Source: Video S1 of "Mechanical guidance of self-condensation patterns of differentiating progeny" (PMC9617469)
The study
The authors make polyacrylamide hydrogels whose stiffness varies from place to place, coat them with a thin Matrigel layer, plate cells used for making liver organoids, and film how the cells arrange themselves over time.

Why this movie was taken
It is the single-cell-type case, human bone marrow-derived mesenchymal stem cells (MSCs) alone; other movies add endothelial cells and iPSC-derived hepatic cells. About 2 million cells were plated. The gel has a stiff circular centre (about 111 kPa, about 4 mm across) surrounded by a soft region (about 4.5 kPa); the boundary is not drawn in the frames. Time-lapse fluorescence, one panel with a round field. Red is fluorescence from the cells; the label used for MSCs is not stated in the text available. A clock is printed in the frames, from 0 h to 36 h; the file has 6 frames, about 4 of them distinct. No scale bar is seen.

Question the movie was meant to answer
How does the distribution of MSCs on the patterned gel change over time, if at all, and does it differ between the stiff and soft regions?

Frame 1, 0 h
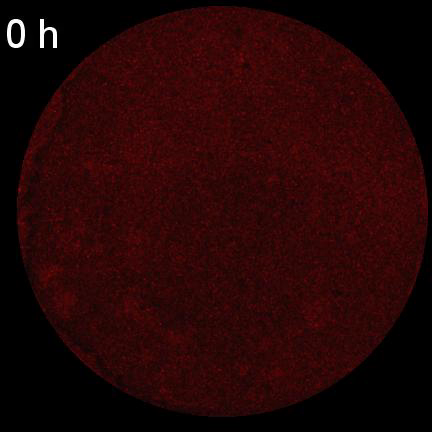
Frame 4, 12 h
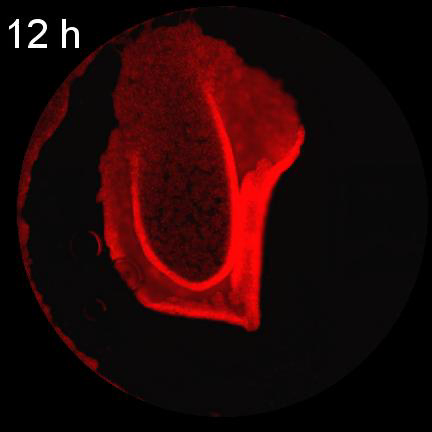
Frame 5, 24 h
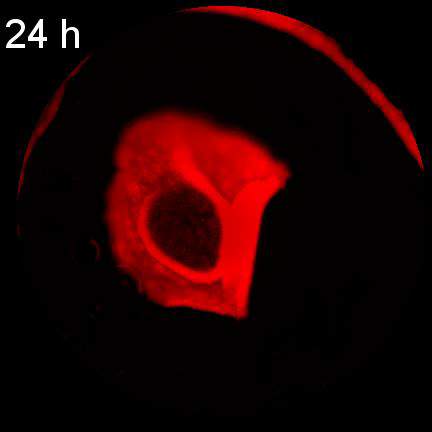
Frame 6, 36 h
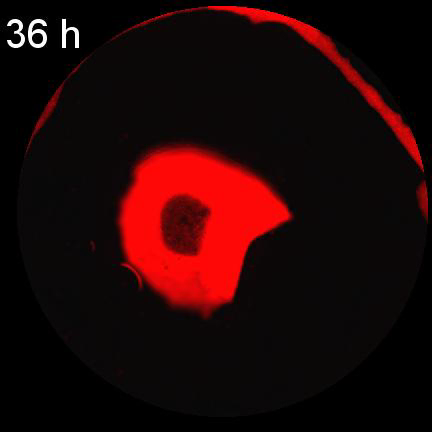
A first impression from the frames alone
The detached MSC sheet may have folded over on itself, so its straight edges would be creases rather than taut cables. At 12 h the dense strip along the straight flank ends inside the tissue in a scalloped, lobed border that overlaps the dimmer neighbouring lobe. The strip along the base also has a beaded inner border. These inner borders look like the ragged free margin on the opposite flank, while the outer edges are straight and meet at a sharp corner. At 24 h the inner border is still visible as a smoother V. Inference: the free margin flipped inward, leaving a crease outside, the old margin inside and extra cell layers between. Folding would concentrate fluorescence without cell packing or a purse-string, and would change the reading of 'taut bands'. A rolled or piled rim is the main alternative.

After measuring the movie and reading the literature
Shrinking stem-cell sheet may fold over at edge
When a sheet of human mesenchymal stem cells came off the soft part of a patterned gel and shrank, one bright straight flank ended in a ragged line inside the tissue, which looks like a rim folded inward but could also be piled-up cells, because no depth images were taken.

The tests that would settle this, depth sections and tracks of rim cells, cannot be run on six frames, and one test I relied on proved unspecific. What follows concerns one MSC sheet.

By 12 h the sheet has left most of the soft region and shrunk around a dim centre. Central texture still matches 6 h at a few patches, so that part stayed in place. Along the right flank lies a dense straight strip.

The described shape is real. The strip stops inside the tissue at a lobed line, sharp (<=6 px) in 22 of 26 adjacent columns. Its outer edge is very smooth, while margins elsewhere are ragged. The border also appears in the paper's 10 h panel, apparently of the same specimen. The base strip is less clear: only 20 of 32 columns are that sharp.

Is it a fold? The step at the lobed line is about two-fold on its inner half (1.86-2.07) but only 1.4-1.8 on its outer half. The smooth oval arc elsewhere in the sheet passes the same sharp two-fold test in most rows. Brightness therefore cannot count layers. What favours a fold is the ragged line on the inside paired with the smooth line on the outside. Total red is stable from 6 to 12 h, within about 2%, so the strip is gathered material rather than a display jump. By row, however, the flank gains up to 31% in upper rows and loses up to 23% in lower ones, so material also moved along it. Piling would conserve it just as well.

The reader's statement that folding could replace packing does not hold: the lobe beside the strip is already about 2.2-2.4 times brighter than the 6 h sheet. A fold may also carry tension, so crease and cable are not exclusive.

One of two other movies, HUVEC/MSC, shows a similar seam-bounded strip, with a 1.7-2.5 step in 16 of 26 rows. The three-cell movie has no continuous sheet and does not test the idea.

The paper attributes the change to contraction and draws heaped rims. A confocal section of another, control condensate shows an upturned edge, which fits a lifted rim but does not show a fold. Fig S5B plots a double-peaked edge only to measure speed. I found no passage on folding. The nearest separate paper opened reports contraction and thickening of released MSC sheets.

Conclusion: observation confirmed at the flank, weaker at the base; inward-folded rim is the leading reading (about 0.55), with heaping a serious rival (about 0.3).

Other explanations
1. Piled, heaped or tightly rolled rim. For: conserved total red fits; the arc shows that sharp two-fold steps occur along a line with no ragged margin; the paper draws heaped rims, and its confocal section of a control condensate in the inhibitor (blebbistatin) experiment shows an upturned edge. Against: it gives no reason for a lobed internal border. About 0.3.
2. Contractile cable alone. For: straight, smooth outer edge. Against: strip about 25-35 px wide with a lobed inner end. It may coexist with a fold. Alone about 0.07.
3. Torn or separate flap overlapping the lobe without a crease. For: would look the same inside. Against: strip is continuous with the outer edge. About 0.06.
4. Focus, saturation or compression artefact. Against: border lies partly below saturation and appears in the separately displayed figure panel. About 0.02.

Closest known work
Nearest opened: PMC9617469 (source), same specimen; reports contraction and concavity. Left as new: only the lobed inner border and its reading as an inward-turned rim.
PMC8046983 (opened by keyword): umbilical-cord MSC sheets released from thermoresponsive dishes contract 2.4-fold in diameter and thicken 8-fold. Same: release-triggered contraction of an MSC sheet. Differs: whole-sheet thickening, no stiffness pattern; passages returned show no folded rim.
PMC8470239 (opened by keyword): MSC sheets self-condense by a ROCK-dependent route with about two-fold compaction. Differs: hills and valleys in an attached sheet.
PMC6018151 (abstract opening only): contractile actomyosin sheets contract from the boundary, and spontaneous buckling follows. Differs: cell-free.
PMC4870626 (abstract opening only): MSC sheet released with oil under one edge; no spontaneous folding stated there.
That released cell sheets shrink, wrinkle and fold is general handling knowledge, not tested here.

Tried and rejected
- 'A sharp two-fold step means two layers': rejected as a stand-alone test, because the smooth arc passes it (20 of 24 and 24 of 24 rows).
- 'The step ratio is near constant': withdrawn; it is 1.39-2.07 across 26 columns.
- Tracking from 12 h to 6 h worked only at central patches. Failures outside them had peaks of 0.23-0.34; a few further patches were intermediate (0.40-0.47) with inconsistent shifts. No rim cells were tracked.
- Contour roughness of the scallop is usable only for one 37 px piece (rms 1.46 px); other levels jumped to neighbouring structures, as did the base inner contour.
- Conservation of red does not separate folding from piling, and fails by row outside y=210-260.
- mmc3 frames 4 and 5 (12 and 24 h) are identical, so not independent. Its step ratio drops to 1.13-1.5 in several rows.
- Layer reading at 36 h rejected for saturation.

